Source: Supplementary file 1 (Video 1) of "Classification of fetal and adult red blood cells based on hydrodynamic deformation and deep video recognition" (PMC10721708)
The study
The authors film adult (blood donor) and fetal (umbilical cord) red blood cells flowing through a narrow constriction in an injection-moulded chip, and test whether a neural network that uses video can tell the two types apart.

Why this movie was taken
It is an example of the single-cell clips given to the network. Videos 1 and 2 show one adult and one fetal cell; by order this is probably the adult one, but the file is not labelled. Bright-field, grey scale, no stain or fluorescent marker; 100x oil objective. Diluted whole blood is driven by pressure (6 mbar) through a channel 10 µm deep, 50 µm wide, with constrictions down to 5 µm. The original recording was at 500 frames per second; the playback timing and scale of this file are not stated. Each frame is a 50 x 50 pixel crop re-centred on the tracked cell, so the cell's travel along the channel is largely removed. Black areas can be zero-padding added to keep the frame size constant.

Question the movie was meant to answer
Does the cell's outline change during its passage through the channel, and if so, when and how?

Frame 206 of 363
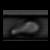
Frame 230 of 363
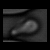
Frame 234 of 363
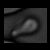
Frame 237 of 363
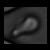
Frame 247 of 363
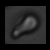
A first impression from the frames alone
A dim, outlined region on one side suggests the cell is much broader than its bright club. Seen: from about frame 206 a dark contour bows away from the bright shaft on one flank and encloses a grey zone between tip and nose. After exit, with no wall nearby, the halo on that flank stays paler and softly edged, while the opposite flank has a tight, dark halo; the difference is still there at about frames 330-341. Inference: a thin membrane-and-haemoglobin sheet may span the hollow, so the true outline would be closer to a D or folded disc, and both the apparent area loss and the failure to recover would be overstated. This matters for any outline-based measurement or network. An uneven diffraction halo from a tilted body could look similar.

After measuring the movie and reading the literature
A faint flap beside a squeezed blood cell
In one red blood cell filmed leaving a narrow channel as a thin bright club, a faint one-sided band suggests that part of the tipped or folded cell lies outside the bright outline, but it is too small to account for most of the apparent shrinkage and its nature is untested.

The test that would settle whether cell material fills the hollow, phase or absorption imaging, cannot be run on these files. The test that could be run, optical simulation, shows that a thin sheet is not required: a tilted solid body can produce the same signs (3 of 128 slabs, 12 of 261 discs, against 4 of 129 sheets and 0 of 122 untilted clubs).

What is seen, in one cell: after leaving a 5 um slit as a bright club, its two flanks differ. The upper halo is paler than the lower in 69 of 69 frames. Beyond it lie a faint ridge at 8.5 px and a second shallow dip at 10-11 px, positive in 62 of 63 aligned frames; the lower flank has a tight dark halo and then a bright overshoot. The disc before entry had an even halo and the pattern turns with the cell, so lens and background are unlikely causes.

The first reader's start at frame 206 is not right. The band is present at frame 85, when that side is visibly cell body, and is followed in all 16 ten-frame medians to 310. Movie 2, a fetal cell, shows a stronger one-sided dim zone with a rim, and the same dip, ridge, dip order across its open side. That makes two cells of two, with no negative case.

The likeliest reading is that the disc rolled or folded towards edge-on and one side still projects past the bright club, either as an out-of-focus rim or a thin flap (0.7 together). The mechanism is untested. Evidence against a sheet in particular: fitted sheets miss the ridge (41 vs 49), gain little over a tilted slab (flank error 4.7 vs 5.6), and a whole-cell fit could not tell the models apart. Evidence against tilt: none of the 26 best-fitting slabs showed the signs, against 2 of 26 sheets.

The larger inference fails on size. Bright area falls from 589 to 185 px and the club's hull is 222 px; a flap reaching 8.5-12 px cannot make up that difference. A disc on edge or folded in a 10 um deep channel could (inference).

The source paper already says that some deformations may be invisible in a 2D view, without describing this flap; Fig. 3 shows the fetal cell's dim side uncommented. Its mask includes halo and flank, and its network sees raw pixels. PMC10994673 makes the projection point for slippers. What remains is one worked example of a known limit.

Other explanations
1. Tilted or rolled cell without any thin sheet: 0.4, counted inside the best explanation because its rim also lies outside the bright outline. For: 3/128 tilted slabs and 12/261 tilted discs reproduce the signs. Against: none of the 26 best-fitting slabs do; fitted slab shows no ridge.
2. Thin sheet across the hollow: 0.3. For: improves the outer level (47 vs data 45), 2 of 26 best-fitting cases meet the signs, movie 2 shows a rim-bounded zone by eye. Against: ridge not fitted; not needed.
3. Diffraction of an untilted solid club, nothing outside: 0.15. For: all fits are coarse (halo error 5.6-6.0 levels), so an unmodelled optical effect remains possible. Against: 0/122; band continuous with earlier body.
4. Most of the disc hidden in the dim zone (full D): 0.08. Against: area and reach.
5. Lens, background, wall or compression: 0.07. Against: even disc halo, pattern turns with the cell, wall out of view after about frame 247. The wall may distort frames 85-235.

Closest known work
Nearest: the source paper's own Discussion (PMC10721708, opened), which says projection can hide deformations. Next PMC10994673 (opened, passages): RBCs in rectangular channels classified from one projection; the same slippers seen along the other axis are not recognised. Same: 2D projection misleads about 3D shape. Differs: steady flow, wider channels, no flap.
PMC6470855 (opened, passages): one-sided slipper shape in a 10 x 3.5 um channel, simulated and filmed; nothing on hidden material in the passages read.
PMC8303182 (opened, passages): cells leave pillar arrays as knizocytes, bent discocytes or parachutes and relax over up to 10-20 s.
PMC6885519 (opened, passages): quantitative phase imaging through 4 um constrictions; optical volume does not change with orientation; the right kind of test.
PMC7303906 and PMC6021115 (opened; only one uninformative passage each).
Left as new: only the specific example, a low-contrast flank followed through the slit and out in one cell.

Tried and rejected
Lens asymmetry, background or padding, onset at frame 206, untilted solid club (0/122). Not rejected: tilted solid body (3/128 slabs, 12/261 discs). Not informative: whole-cell fit. The per-frame ridge search in a check (ridge-dip above 2 in 56/69) is biased towards finding a ridge, so fixed positions were used (62/63). Outer-zone mean 8-12 px was lower on the upper flank in 68/69. My earlier statement that the paper says nothing on 3D shape was wrong and is corrected from a check.

